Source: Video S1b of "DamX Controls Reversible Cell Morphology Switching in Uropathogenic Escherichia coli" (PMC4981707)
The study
The authors study the cell shapes UPEC takes on during bladder infection, and test what the cell division gene damX does, using infected bladder cells in flow chambers, mice, and bacteria on bare glass in flow chambers.

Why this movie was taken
It is the uninduced control for a damX overexpression experiment. Strain UTI89 (a human cystitis isolate) carries plasmid pSKdamX, in which damX is switched on by arabinose and repressed by glucose. Bacteria grown overnight on plates with 0.4% glucose were seeded on a glass slide in a flow chamber, then kept under flowing EZ medium with 0.4% glucose throughout (label in the frames), at 37°C. Single panel, greyscale transmitted light, no fluorescent marker; 40× objective, each image collapsed from 26 Z-slices 0.5 µm apart. Frames are 10 min apart according to the caption; no clock is printed. Scale bar 20 µm.

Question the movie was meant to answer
How do the number, length and arrangement of the bacteria change over time when damX on the plasmid is kept repressed?

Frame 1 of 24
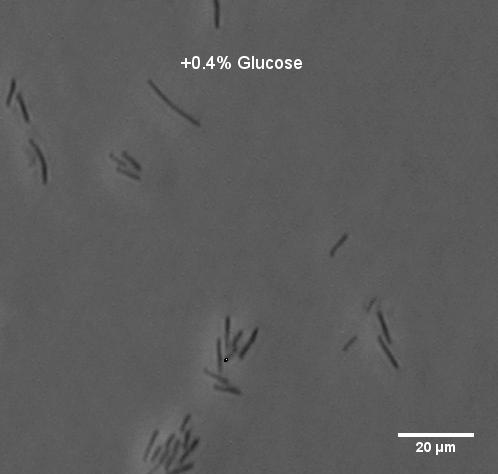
These are uropathogenic E. coli, rods that elongate by inserting new peptidoglycan along their side walls and divide when FtsZ and its partners build a septum at midcell. DamX belongs to that machinery: it spans the inner membrane, and its SPOR domain binds septal peptidoglycan. In other E. coli work, excess DamX blocks division and yields filaments. Here glucose should hold the plasmid's arabinose promoter off, mainly by lowering cAMP-CRP activation, while any chromosomal damX continues to supply the septum. The control therefore asks whether growth and division stay coupled: if so, cell number should climb while individual length stays bounded.

At the start, the population is sparse and consists mostly of short, separate rods, roughly 5 to 8 µm long, attached singly or in small groups. The densest group, with a dozen or so roughly parallel cells, could be sisters that stayed together or cells that settled as a clump; one frame cannot tell. One slightly curved rod of about 18 µm stands out. It may be a chain of cells with unresolved septa or a cell that has delayed division, so a few long cells exist without induction. Fainter rods probably lie partly off the glass. Growth cannot yet be judged.

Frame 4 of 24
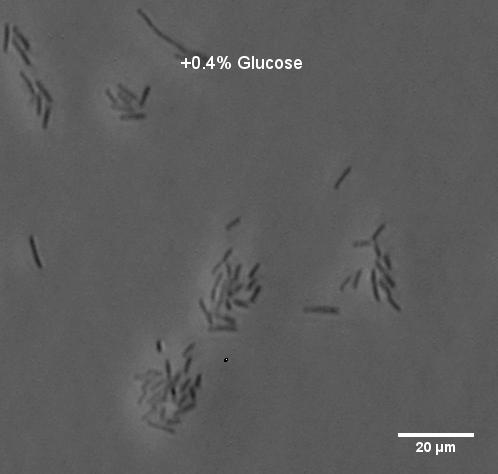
The bacteria are keeping growth and division coupled. Over about 30 minutes the attached groups become roughly twice as crowded or more, while most rods stay near 4 to 8 µm. The isolated rod shows the cycle best: it shortens from about 7 to 4 µm, then regrows to about 7 µm. It probably divided and lost one daughter to the flow, and its regrowth suggests a doubling time of roughly 30 minutes. The long, bent rod at the left edge has likewise given way to several short cells, as expected if working septa resolve it.

The longest rod has also changed. By 10 minutes a short cell of about 6 µm lies at an angle across one end, beside a remainder of about 16 µm. Together they match the length an 18 µm cell would reach by growing at this rate, so the short cell is probably a daughter cut off near one end. The label then hides that end, and the remainder stays long.

Daughters mostly stay beside their sisters, so the clumps enlarge where they are; the shift shared by the whole field is stage drift, not migration. Two lone rods appear on bare glass, probably having settled from the flow, so division does not explain every added cell.

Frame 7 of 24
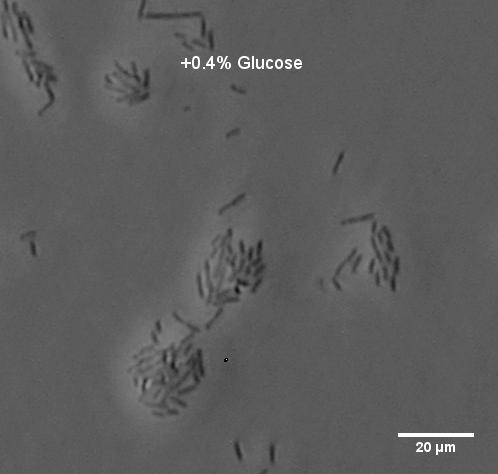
The bacteria keep completing septa, and even the longest cell is beginning to resolve. It has changed from a gently curved rod into segments meeting a middle piece at sharp corners. A stiff, continuous wall would not normally fold like this, so the corners probably mark finished or nearly finished divisions with poles still touching. The right-hand arm goes further: by now it is two separate rods of about 5 to 6 µm, with a few more short cells beside them, so this cell is being cut up from one end. The middle piece lengthens from about 14 to 16 or 17 µm and shows no clear septum yet, so division there lags behind growth.

Single rods show the cycle more directly. One becomes two side-by-side cells, then only one remains, which supports the earlier idea that flow removes daughters. The rod at the left edge shortens from about 9 to 6 µm, regrows, then gives a hinged pair about 20 minutes later. It began that growth well above newborn length, so 20 minutes is less than a full doubling; its lengthening still fits roughly 30 to 35 minutes.

The clumps become denser more than broader, with some cells overlapping, probably because attached sisters wedge between or above neighbours. Most rods remain about 4 to 8 µm, as expected with plasmid damX repressed.

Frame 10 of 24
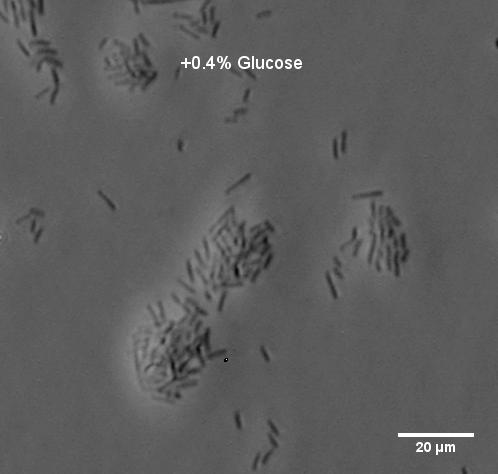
The bacteria have gone through about one more growth and division cycle, again without producing new filaments. The pair at the left edge has become four cells, and each of two rods near the lower edge has yielded a pair. A neighbouring rod lengthens from about 5 to over 7 µm, then shortens to under 5 µm beside no sister, another probable daughter lost to the flow. A rod that settled on bare glass grows from about 4.6 to 6.4 µm in 20 minutes, a doubling time near 40 minutes, so individual growth spans roughly 30 to 40 minutes.

New cells now nearly bridge the two large clumps. Their edges spread by growth of attached bacteria, while their centres overlap more, probably as rods pushed by dividing neighbours stack upward. In the right-hand group, daughters mostly stay side by side as parallel rods.

The longest cell's former arm is now a group of about seven short cells, so that end of it divides normally. Its middle piece still shows no clear septum, but drift is carrying it out of view, so the fate of that part remains unknown.

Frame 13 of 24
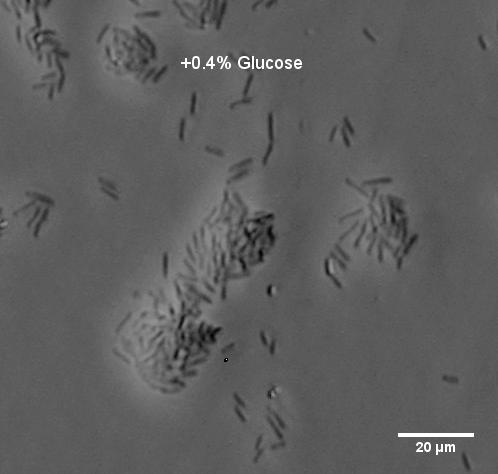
The bacteria complete another round of division, and the dividing cell population now joins the two large clumps. The lone rod beside the lower clump lengthens from about 4.5 to over 6 µm in 20 minutes, then becomes two cells of roughly 4 to 5 µm; a rod farther below follows the same course. Two other isolated rods, already 7 to 8 µm long, become pairs within the first 10 minutes. These neighbours divide at different times but similar lengths, so each cell probably runs its own size-linked cycle, with septation intact under repression.

In the right-hand group, the once-parallel rods now splay outward, probably because growing cells push sisters apart while some poles stay attached.

A bent cell or pair, about 14 µm overall, appears above the clumps within 10 minutes. That is too fast for growth in place, so it probably settled from the flow; its kink suggests two touching daughters rather than a new filament. The original longest cell's middle piece has left view unresolved, while the short cells derived from its end remain at the edge of the field.

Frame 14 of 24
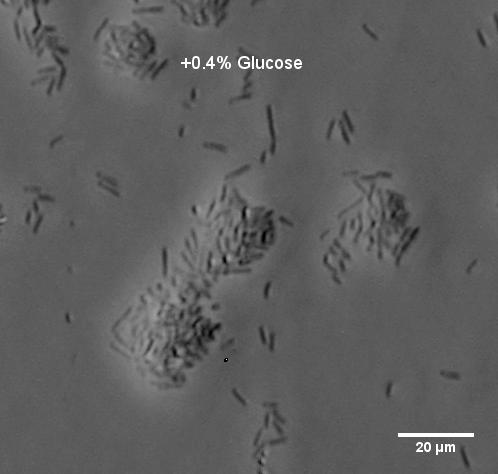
The clumps are probably thickening upward: many cells in the lower one show short, dark profiles of 2 to 3 µm, below the roughly 4 to 5 µm of newborn rods on bare glass, while its outline has not visibly spread in 10 minutes. Crowded neighbours have probably tipped these rods partly on end, although recent divisions may add to the effect. A dot-like cell beside the clumps now lies flat as a rod of about 4.5 µm, evidence that cells can stand on a pole. Some shortening I read earlier as division with daughter loss may therefore have been tilting.

Septation still keeps pace with growth, and the flow still removes offspring. Beside the lower clump, a newborn pair grows from about 4.5 to 5 µm. Below it, the other newborn pair is now a single rod of about 5.5 µm, so one of those sisters has detached. The bent newcomer is now a straighter structure of about 13.5 µm with a short cell beside its end; together they are close to the length expected after 10 minutes of growth, so the short cell is probably its daughter. Several new single rods appear on bare glass, probably settled from the flow.

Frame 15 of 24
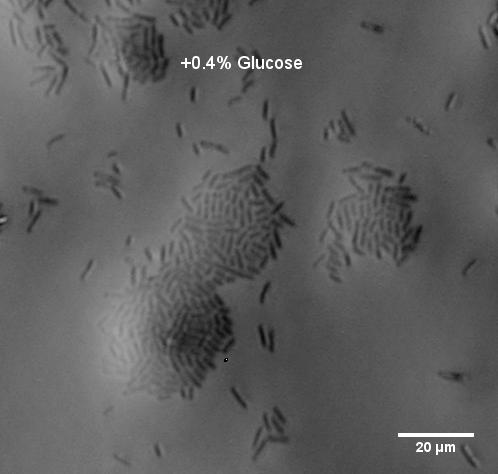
The layer of attached bacteria is close-packed, with neighbouring rods lined up in small aligned patches, as expected when rods grow and divide while pressed together. The order itself is probably not new: every clump looks ordered at once, and the background also becomes uneven across cell-free glass, so this image was probably focused or projected differently and mainly shows one layer, perhaps the one against the glass. It therefore says little about how thick the colonies are. The two large clumps form one continuous colony, and most of its visible cells lie flat at roughly 3 to 5 µm, with no filaments among them.

Septation continues on open glass. The 13 µm structure above the colony has resolved into a separate cell of about 5 µm and a kinked remainder of about 10 µm, probably two touching cells, so it was not a lasting filament. The newborn pair beside the colony lengthens further without dividing, and the lone rod below it grows past 6 µm. The small pair to the left of the colony is now a cluster of several cells, through division and perhaps settling.

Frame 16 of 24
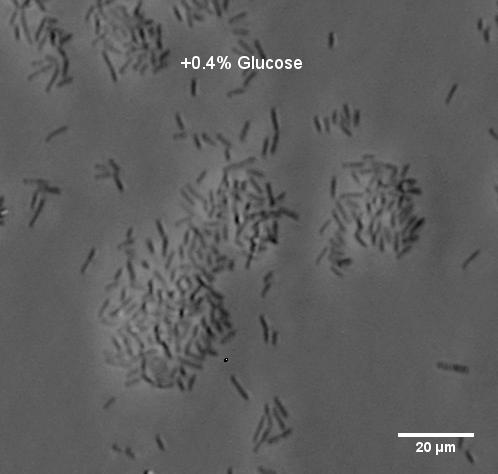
The bacteria keep dividing at ordinary lengths, and the colonies again look several cells deep. Every clump changes from aligned patches to crossing rods within ten minutes, while the background returns to even shading. Mass reorientation is therefore unlikely; the projection probably now includes upper layers that the previous image mostly missed, with the ordered sheet as one layer beneath or among them. That supports upward thickening.

Cells on open glass show the division cycle more reliably. The 6 µm rod beside the colony becomes two end-to-end cells of about 4 µm, and the bent 7 µm rod above it resolves into two. The lone rod below the colony lengthens from about 6.5 to 7.5 µm without separating. One member of the nearby pair grows similarly, while its partner shortens to about 4 µm, by division and daughter loss or by tilting. Jointed dark lines and a curved outline in the colony could be overlapping rods, so they are not good evidence for filaments.

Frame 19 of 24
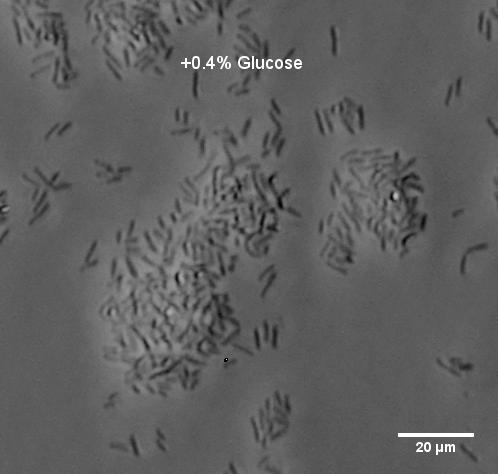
Isolated bacteria go through roughly one more doubling, and septa again resolve almost every long form. One rod near the label lengthens steadily from about 4 to 7.5 or 8 µm in 30 minutes, a doubling time of a little over 30 minutes, and is still undivided, as expected at that length. Another goes from about 6 to nearly 12 µm but hinges sharply into two arms, probably daughters joined at a pole. Several 6 to 7 µm rods are now pairs, and the kinked 10 to 12 µm structure above the colony has become a zigzag of short cells. The beaded dark line beside the upper clump lasts at least 10 minutes but is gone by 20, so it was probably overlapping or touching rods rather than a filament.

The area covered by the main colony grows by only about a fifth and that of the right-hand colony by less, although cells keep dividing, so their new cells probably stack upward or shed into the flow. Persistent dots and rings inside them fit rods standing on a pole, though defocus contributes. Attachment is reversible: the lone 7.5 µm rod below the colony vanishes, and another rod settles then leaves. The loose group nearby closes into a raft of roughly a dozen near-parallel rods, through division and realignment.

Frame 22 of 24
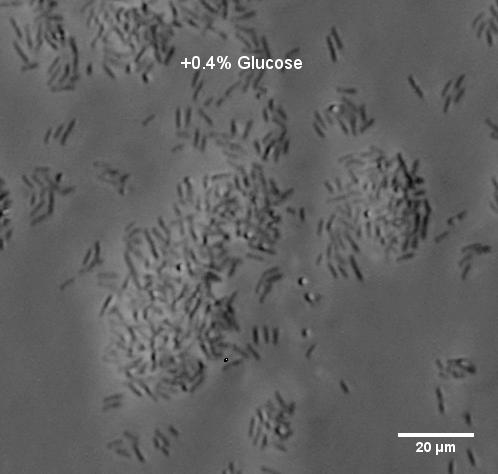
Isolated bacteria complete about another doubling, with septation still bounding their length. The hinged, nearly 12 µm form beside the right-hand colony becomes a cluster of several short cells, which supports reading its bend as joined daughters. The 8 µm rod near the label divides within the first 10 minutes into two end-to-end cells of about 4 to 5 µm, which then slide side by side and reach about 6 µm. It went from newborn length to division in 40 minutes or less, an ordinary cycle rather than a delay. A nearby pair becomes four.

Attachment and loss now shape the colonies as much as division does. The main colony gains a notch on its right flank and loses the curved outline there, probably as flow strips weakly held cells. A loose string of cells with a tapering tail appears on nearby glass and largely disappears within 10 minutes, leaving scattered rods and round profiles that may be pole-standing cells. Its cells were probably moving in the flow, and since each image combines slices taken in sequence, one moving cell could be drawn several times. The three-rod group briefly gains members, then returns to three shorter rods, consistent with division followed by daughter loss. In the small lower raft, parallel rods become crossed and partly tipped, probably because growth within a confined cluster forces them upward.

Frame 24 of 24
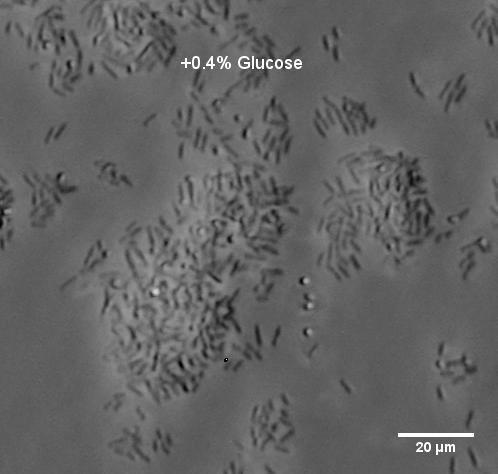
The bacteria still couple growth to septation at the end, while flow keeps removing some of the offspring. The two 6 µm sisters near the label have become three short cells within 20 minutes, so at least one has divided. The curved forms beside the main colony's notch also give way to short cells.

Growth itself looks slower. Several isolated rods lengthen by only about a fifth in 20 minutes, a doubling time near 70 minutes, where rods earlier in the movie took 30 to 40. Nutrient or oxygen depletion near the colonies is a possible cause, but tilting could contribute and only a few cells can be measured.

The three-rod group lengthens from about 4.5 to 5.5 µm, then loses its middle member outright, which is detachment rather than division. A 7 µm rod at lower right, already notched at its middle, becomes a single cell under 4 µm, so it probably divided and lost a daughter. Most round profiles stay fixed and round, as expected of cells anchored by a pole. The main colony barely widens and its interior stays jumbled, so growth there probably goes upward or into the flow.

Over nearly four hours, then, the bacteria yield many more short rods in dense, layered colonies. The fate of the original longest cell's middle piece was never seen, and DamX itself was not measured.

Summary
Attached UPEC lengthen as rods, build a septum and separate into daughters, which stay beside their sisters or leave in the flow. At 0 min, about 30 mostly separate rods of 5 to 8 µm are present, with one of about 18 µm. By 30 min the groups are about twice as crowded. Isolated rods that could be measured lengthen with a doubling time of about 30 to 40 minutes, both early and as late as 200 min; they start near 4 to 5 µm and divide near 7 to 8 µm. By 90 min two large clumps nearly touch, and by 120 min they have joined. The colonies then show crossing, overlapping and probably tipped cells, consistent with growth away from the glass; the orderly sheet at 140 min is seen in one differently shaded image. From 180 to 230 min the main colony barely widens while smaller groups fill in and some cells detach. In the last 20 minutes a few isolated rods grow at about half the earlier rate. Long or bent forms on open glass that could be followed resolve into short cells.

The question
Bacterial number rises from about 30 to several hundred visible cells, most individuals stay about 3 to 8 µm long, and separate rods become dense, apparently layered colonies with scattered groups between them. Frames 1, 10, 14, 19 and 24 show this sequence. No lasting filamentous population develops, whereas in the induced movie (Video S1a) one cell becomes a smooth filament of about 50 µm by 70 min. The answer for number is partial: visible cell area rises about sevenfold, while unbroken doubling every 35 minutes would give well over fiftyfold, so most offspring must have washed away, left view or been hidden in upper layers. Exact length is uncertain where rods tilt. The 18 µm cell shed short cells from one end, but its middle piece left view undivided.

The label needs checking. The arabinose-fed empty-vector control (Video S1c) shows the same bacteria, frame for frame, where the two fields overlap, so at least one label must be wrong. Neither condition should overproduce DamX, so the short-rod result stands as an uninduced baseline, but this movie cannot by itself establish repression of plasmid damX by glucose, nor count as a second independent control.

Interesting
1. The longest cell seems to divide from one end: by 10 min it had probably cut off a 6 µm daughter, and by 90 min that end was a group of about seven short cells, while a 16 to 17 µm middle piece still showed no septum. Division near an end: fairly sure; why the middle lagged: unknown. Tracking FtsZ and DamX fusions in such cells would show whether rings form first near the poles.

2. Growth seems to slow at the end, from a doubling time of 30 to 40 minutes to about 70. Depletion around the growing colonies is one explanation; tilting or attachment effects are others. Low to moderate confidence, as only a few rods were measurable. Longer recording at different flow rates, with a membrane dye for three-dimensional length, would test it.

3. Round profiles persist on glass near the colonies at the end. They are probably rods held by one pole, since an earlier dot later lay flat, but rounded, wall-damaged cells remain possible. Moderate confidence. Confocal stacks with a membrane dye would distinguish them; comparing adhesin mutants, such as fim, under different flow rates would test what holds them.

